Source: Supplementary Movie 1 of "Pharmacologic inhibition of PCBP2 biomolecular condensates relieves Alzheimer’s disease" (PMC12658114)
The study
The authors examine where PCBP2 is found in patient brain tissue, mouse models and cultured human neuroblastoma cells (SH-SY5Y), and whether it gathers into membrane-less bodies, which they call condensates. They also test what such bodies contain and how a small molecule affects them.

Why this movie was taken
It is part of the basic description of PCBP2 in living cells, before any drug is tested. The cells are most likely SH-SY5Y stably expressing mCherry-tagged PCBP2 (red), with DNA most likely stained with Hoechst (blue); the text does not restate the line or dyes for this movie. No treatment is mentioned. There is a single panel, with red and blue merged. A yellow and a green arrow are drawn on the frames; their meaning is not explained. There are 23 frames; no clock or scale bar is visible in the frames supplied, and the frame interval is not stated.

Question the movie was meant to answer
How does the red PCBP2 signal in a living cell behave over time, in position, shape, size and number of any bright bodies?

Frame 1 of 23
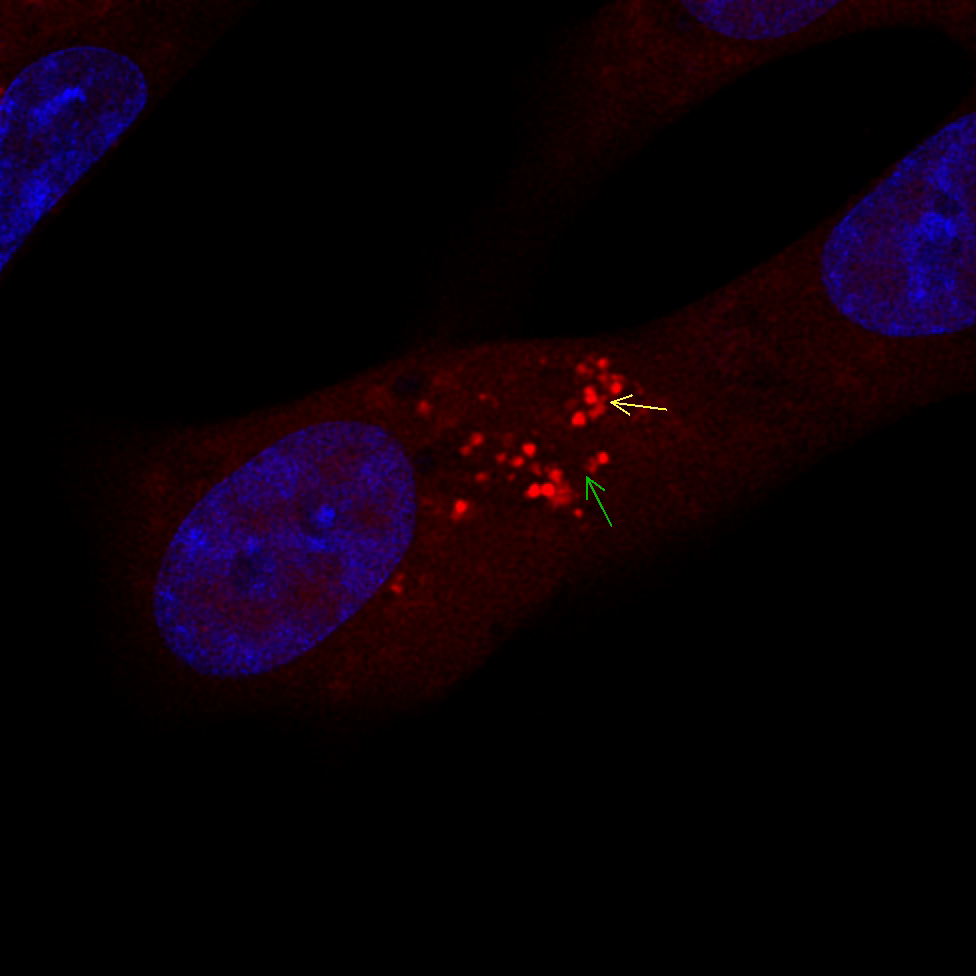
PCBP2 binds C-rich stretches of RNA through three KH domains, and is known from other work to regulate mRNA stability and translation, carry iron, and join stress granules and P-bodies. Many weak contacts among such proteins and RNAs can concentrate them into bodies without a membrane, which exchange molecules with the surrounding cytosol. If these bodies are liquid-like, they should drift, round up, and fuse on contact; solid aggregates would stick together without merging.

In this presumably untreated neuroblastoma cell, mCherry-PCBP2 already exists in two pools: a dim one that fills both cytoplasm and nucleus at similar strength, sparing two nucleolus-like patches, and roughly thirty bright, mostly round bodies. The nuclear share fits a protein that works on RNA in both compartments, yet the bodies are all cytoplasmic and gather mainly on one side of the nucleus, toward the cell's extension. Several touch or overlap, including a tight pair in the central cluster and a group at the yellow arrow, so they could be about to fuse, separating, or merely tethered. Neighbouring cells show almost only diffuse protein in this plane, so body formation varies between cells, perhaps with expression level. The smooth, intact nucleus gives no sign of cell death. One frame cannot exclude lysosomes, which also cluster beside the nucleus and can retain acid-resistant mCherry (PMC3931630); the bodies' behaviour over time will help, but would not prove their identity.

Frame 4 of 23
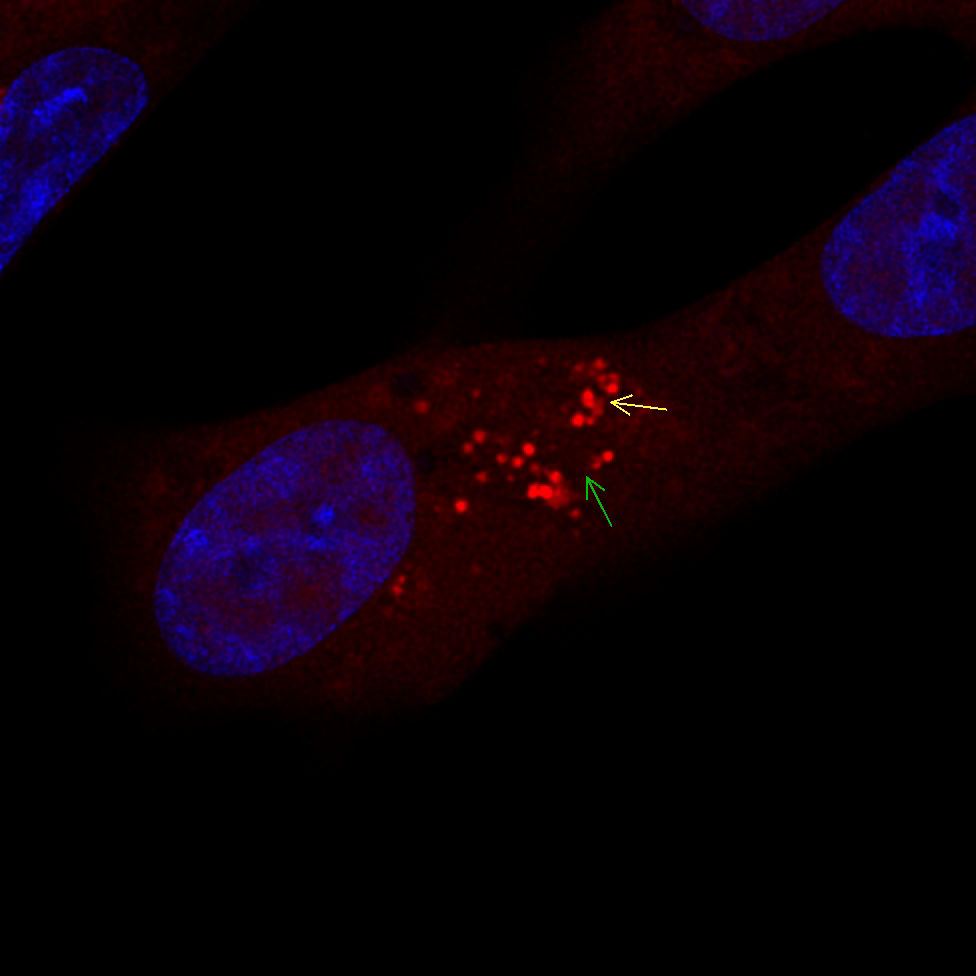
The PCBP2 bodies are mobile but confined: over three intervals most shift by less than about one diameter and keep the same neighbours. That looks more like jostling within crowded or cytoskeleton-bounded cytoplasm than long-range motor transport, although without a frame interval the speed is unknown.

The clearest shape change is in the body closest to the nucleus on its extension-facing side, which starts with a short tail and is compact and round by the next frame, then stays so. A liquid droplet absorbing a small neighbour would round up this way under surface tension, but a dim companion slipping out of the optical section would look the same. In the central cluster, the tight pair presses closer together, yet two lobes remain, so fusion is not complete. Two bodies at the yellow arrow also now look joined into one elongated shape, while the pair by the green arrow drifts slightly without merging. The diffuse pool looks unchanged, giving no sign of wholesale assembly or dissolution.

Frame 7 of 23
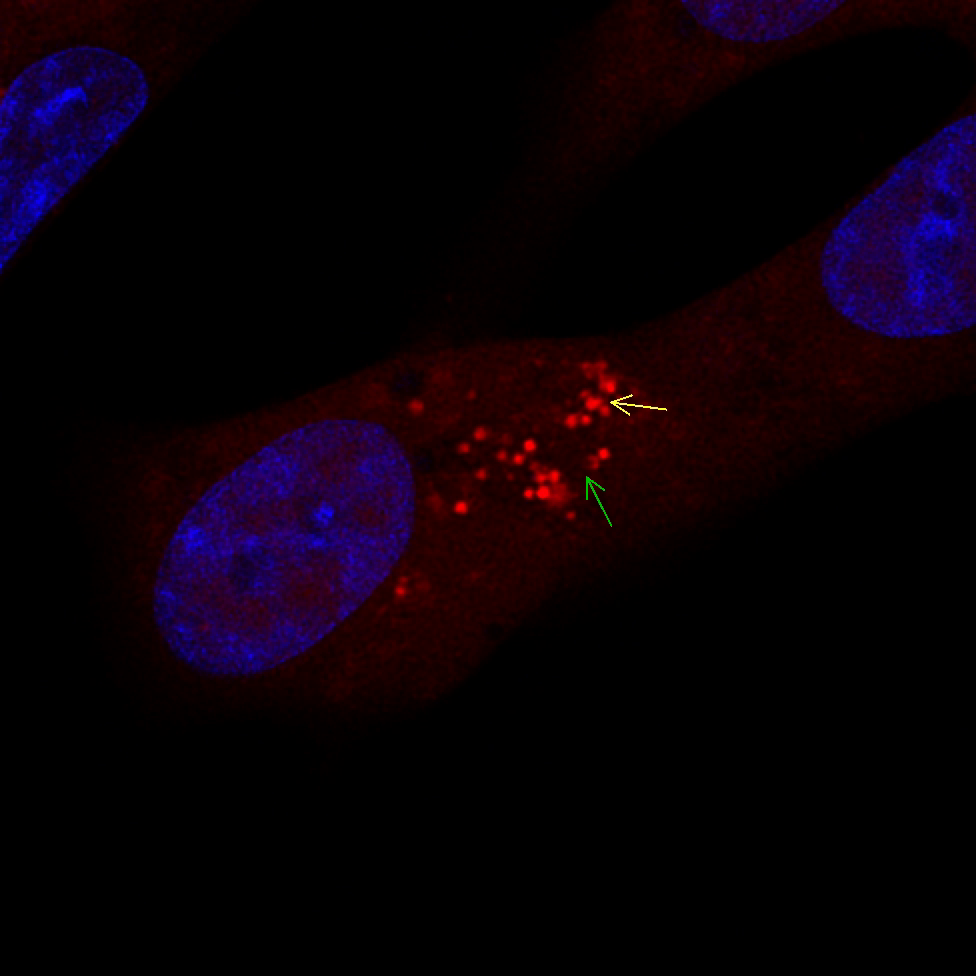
One PCBP2 body in the central cluster appears to come apart. The lobe of the tight pair nearer the nucleus stretches into an arch, then resolves into two: a small compact spot stays behind with a narrow gap, while the rest slides along the flank of the large body and by this frame sits beside the body at the top of the cluster. Either two bodies had been stacked and looked like one, or one body divided. The large lobe keeps its own outline throughout, so the earlier suggestion of incomplete fusion now looks wrong. A skin of surface protein or RNA, slow internal flow or a bounding membrane could each prevent merging, as could lying at slightly different depths.

At the yellow arrow, the elongated body draws together into a bright, nearly round spot by frame 6, as a fusing droplet would, but a faint speck remains where its upper lobe had been and one frame later it is drawn out again in another direction. Overlap therefore remains as likely as fusion. A small body also becomes distinct beside the lowest one. The green-arrow pair remains unmerged.

Faint, blurred bodies appear beside the nucleus, probably drifting toward the focal plane, so changes in number here need not mean assembly. The overall cluster remains in place.

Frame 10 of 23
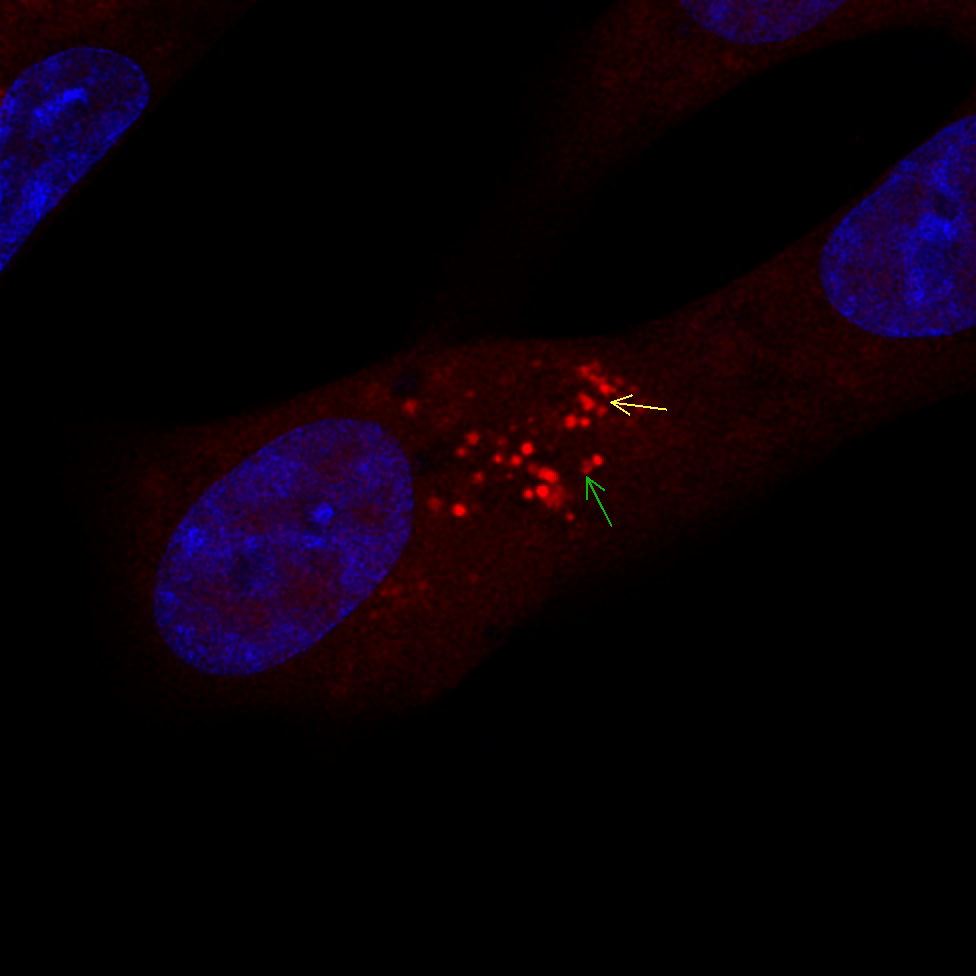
Two PCBP2 bodies at the top of the central cluster now look like the best fusion candidate so far; one of them is the piece that has just slid up from below. They begin side by side, touch in the next frame, then become one larger, elongated spot without a clear gap, and shorten slightly. A viscous droplet could pass through this shape while relaxing, but it has not rounded up, so close overlap remains possible. The larger body just below still keeps its smaller neighbour separate, so contact does not always lead to merging.

At the yellow arrow, the spot that had briefly looked round opens into a dimmer, curved, two-part shape, which makes temporary overlap more likely there than fusion, and the bodies above it shuffle into an uneven string. The green-arrow pair drifts slightly toward the nucleus together, still two-lobed, as if tethered or carried by the same cytoplasm.

Beside the nucleus, away from the main cluster, a bright body holds through frame 8 and then drops to faint specks in a single frame, while a dim one nearer the cluster sharpens. So abrupt a loss, with an opposite change nearby, suits movement through the focal plane, though local dissolution of the first cannot be excluded.

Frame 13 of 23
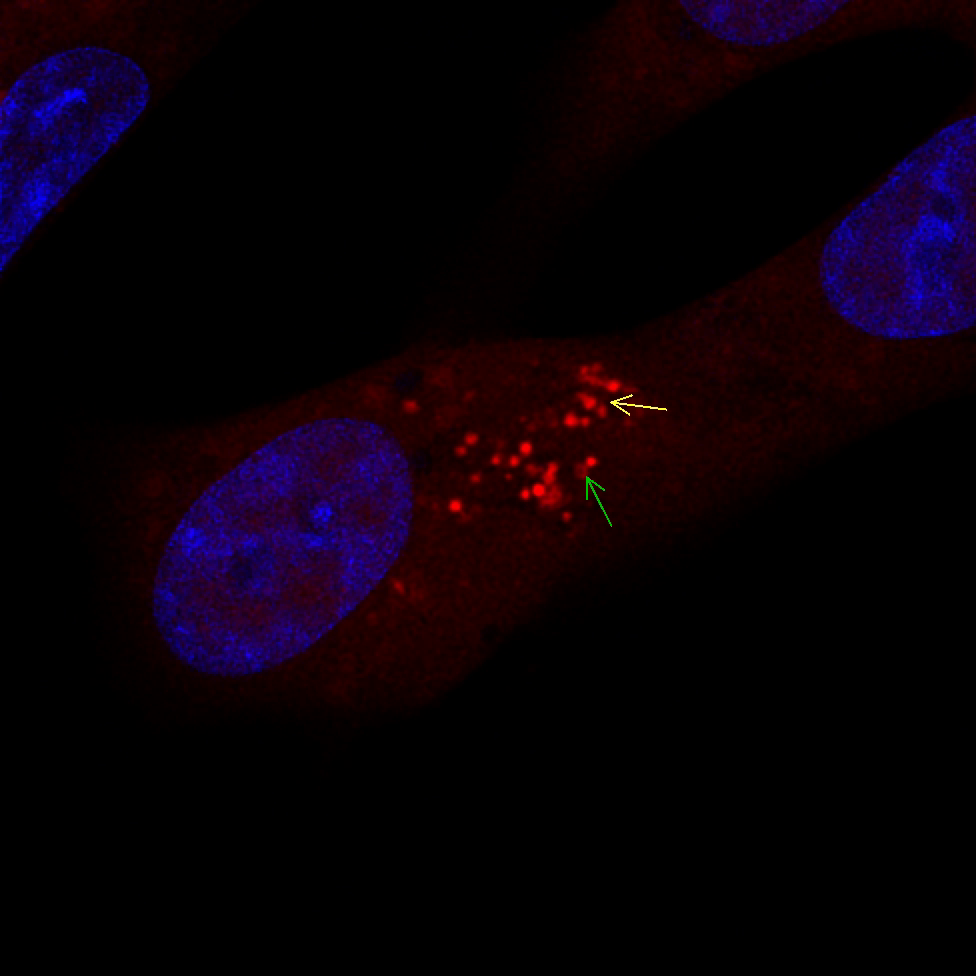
The PCBP2 bodies keep meeting without clearly merging. The fusion candidate at the top of the central cluster shortens into a brighter, more compact spot in frame 11, then stretches out again into a narrow, lobed column leading down toward the largest body. A freely flowing droplet should stay compact once it has rounded, so my earlier reading of fusion now looks less likely than small bodies overlapping or sticking together.

At the yellow arrow, the brightest member of the string shifts outward by about its own diameter and stands out as a round spot, while its former neighbours trail behind as a dim curved group still reaching toward it. This again fits loose contact or tethering.

In the green-arrow pair, the member nearer the arrow tip fades to a faint smudge while its partner stays compact. The dim companion of the body nearest the nucleus also fades. Farther round the nucleus, a spot sharpens again close to where the bright body had vanished, as expected if that body had only left the focal plane. Movement in depth probably explains these changes, but loss of PCBP2 from individual bodies is possible; so little protein is involved that the diffuse pool would not reveal it.

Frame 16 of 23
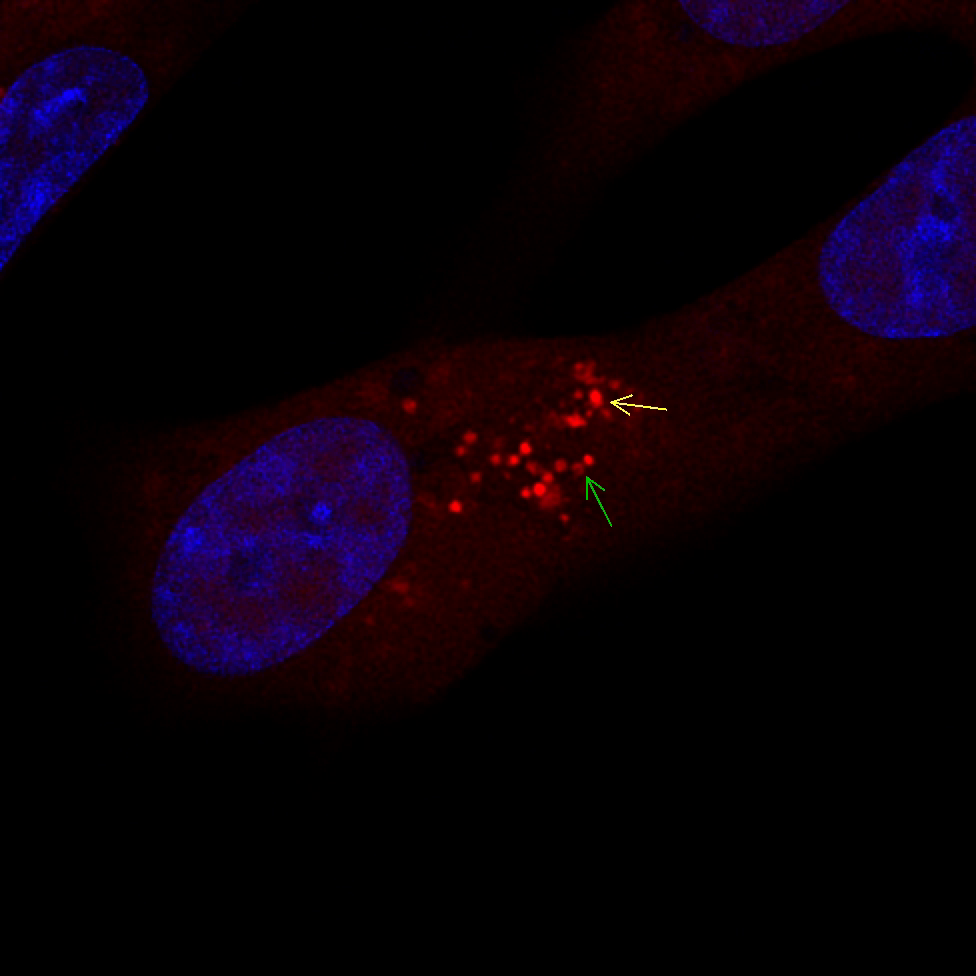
The strongest evidence so far for PCBP2 bodies merging appears at the yellow arrow, while an earlier candidate comes apart. Near the arrow tip, two bodies press together into a two-lobed shape, then one frame later form a single bright, smooth oval. Liquid-like material could fuse and relax this way, but one body sliding above the other would look similar; the oval needs to stay single and become rounder. The round body that had stood apart is no longer bright there. It may have moved inward to become one of the pair, or left the focal plane.

In the central cluster, the lobed column separates into two distinct bodies, one ending nearer the green-arrow pair. Its members had probably been touching or overlapping, though brief merging followed by splitting would leave the same result. The faded member of the green-arrow pair partly sharpens again, favouring movement in depth over dissolution. The diffuse PCBP2 pool changes little, so the visible changes are local rearrangements.

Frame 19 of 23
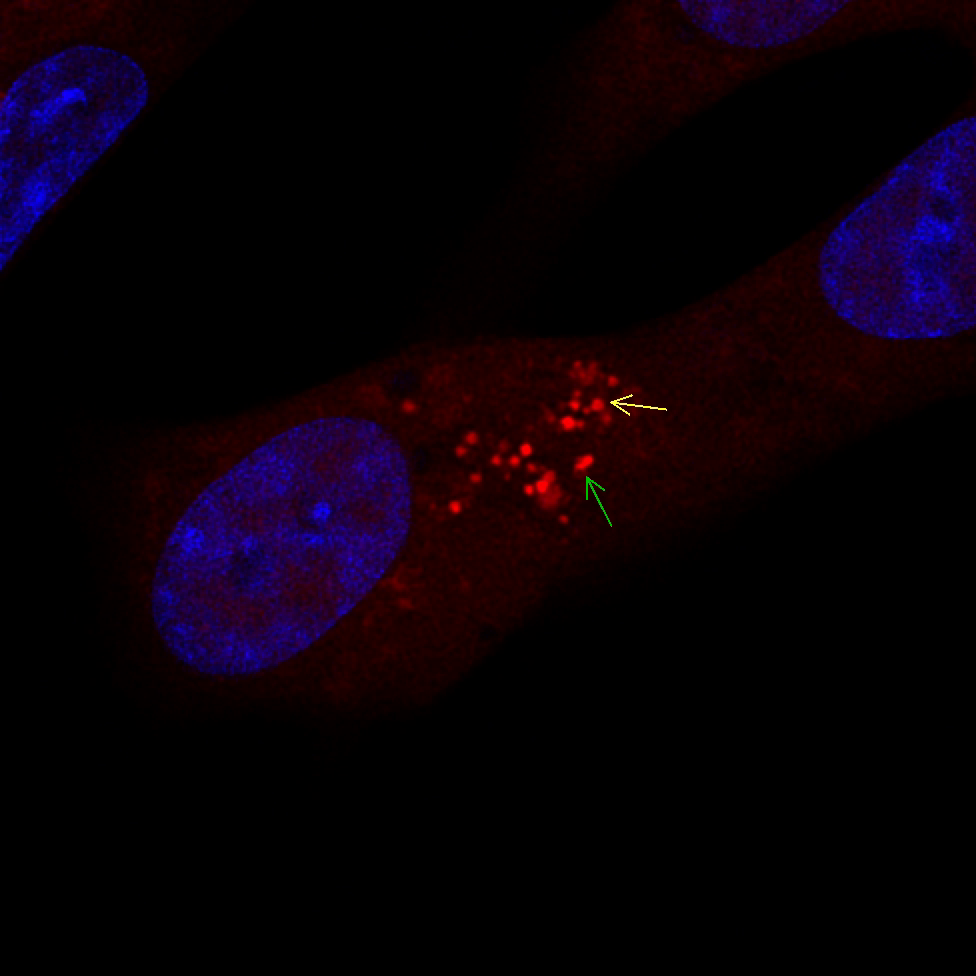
PCBP2 bodies can close a gap between them and make contact within a few frames. The body that broke from the central column last time moves steadily toward the green-arrow pair, covering more than its own diameter. By frame 18 it lies beside the bright outer member, and the dim member between them is no longer distinct, having been hidden, absorbed or lost from focus. One frame later the two bright bodies form a single elongated, slightly waisted shape. That is how early droplet fusion could look, but adhesion or overlap would match until it rounds up. The consistent direction could reflect cytoskeletal transport, local cytoplasmic flow or chance.

At the yellow arrow, the smooth oval persists for one frame, then gives way to a dimmer spot with a separate body beside it. Its apparent fusion therefore now looks more like overlap or brief contact, though splitting is possible. The central bodies press closer again, while the diffuse pool remains steady.

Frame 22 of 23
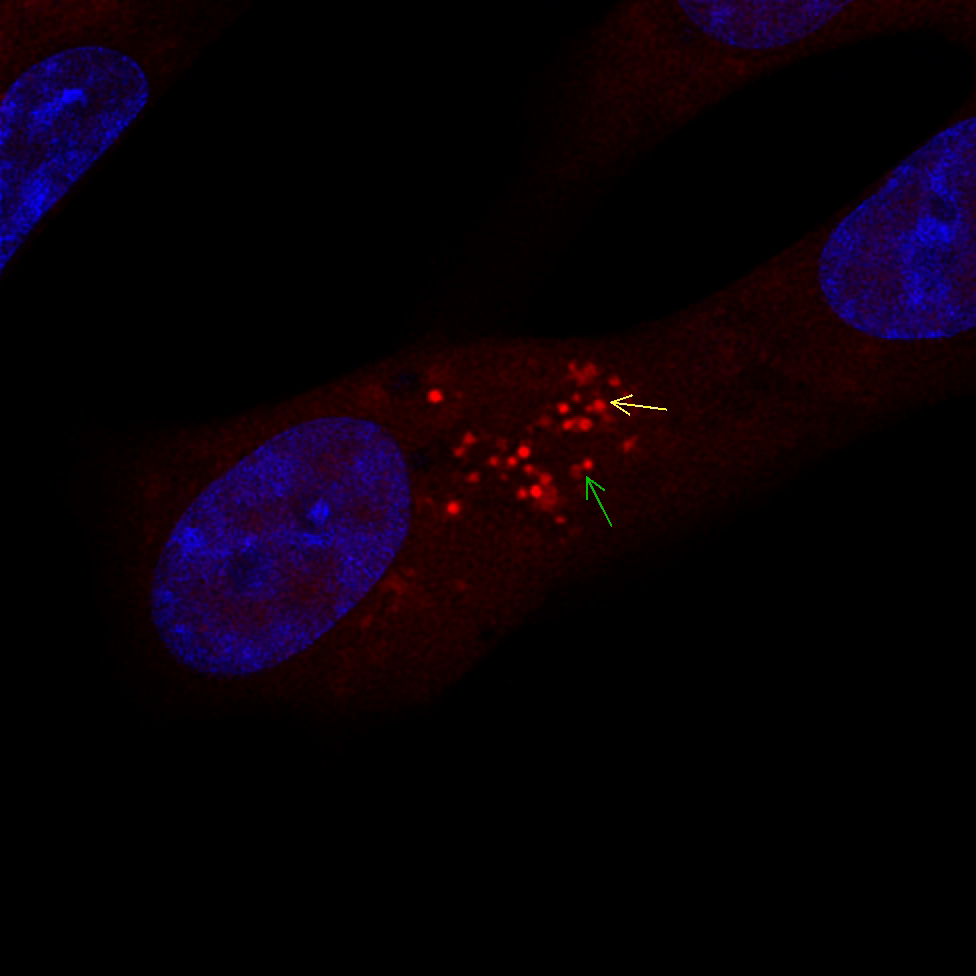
Two PCBP2 bodies at the green arrow look merged for one frame and then part. The waisted shape becomes a single larger, brighter, rounder spot in frame 20, just as a fusing droplet would, with the dim inner companion visible again beside it. By the next frame the spot has shrunk to its usual size and a separate body lies beyond it. That body carries about the same signal as the one that had approached the pair, and the original pair is left behind. A passing encounter without lasting mixing explains this most simply, and the dim member had been hidden rather than absorbed, though brief fusion and division would look alike.

If it is the same body throughout, it next moves almost two diameters farther into the cell's extension, dimming a little. Repeated steps in one direction favour cytoskeletal transport over random jostling, although local flow remains possible. My early picture of purely confined motion therefore does not fit every body.

Beside the nucleus, a dim body that had stayed almost still now also moves about two diameters toward the extension and roughly doubles in brightness, probably by entering focus. Recruitment from the diffuse pool cannot be excluded, because the gain would be far too small to deplete that pool visibly. At the yellow arrow, a bright compact spot opens into two neighbours, again suggesting reversible contact.

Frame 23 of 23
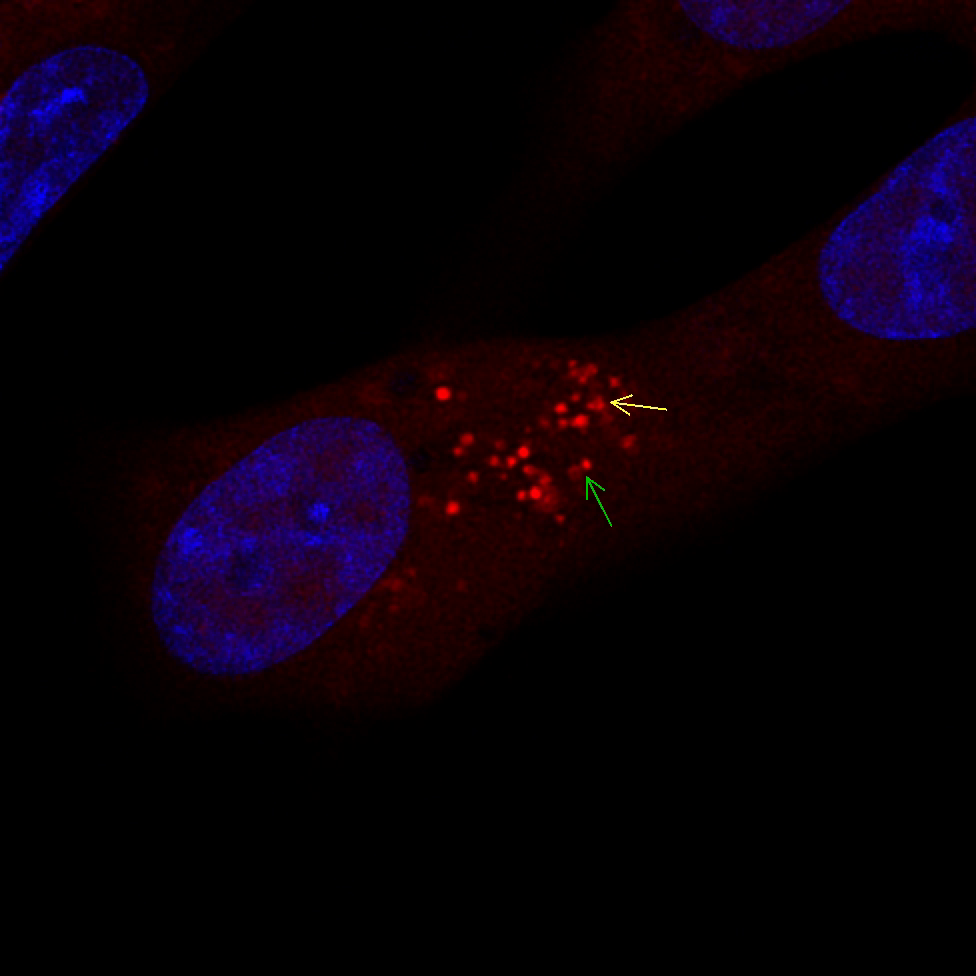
The PCBP2 bodies end the movie still mobile, separate and cytoplasmic. The round body beside the nucleus shifts about half its diameter toward the extension without losing brightness or shape, as expected of an intact body being carried or drifting. The probable traveller beyond the green arrow barely moves, so its movement may be intermittent; motor-driven cargoes often pause, but one interval cannot show this.

At the yellow arrow, the tip body dims and broadens, while a blurred patch above resolves into several specks, probably through movement in depth. Just below, the larger of two neighbours becomes wider and brighter, but the smaller remains distinct.

Across the movie, contact is common and often reversible; several touching bodies became compact for a frame or two, but none was seen to round up and stay merged. Roundness and mobility fit condensates but do not prove liquidity, and lysosomes remain possible. The diffuse signal has fallen by about 16% in this cell's cytoplasm and nucleus, and by about 13% in a neighbour without bright bodies there. Photobleaching is therefore the likeliest cause, and nothing points to wholesale assembly or dissolution. Photobleaching recovery and lysosomal co-labelling would test these readings.

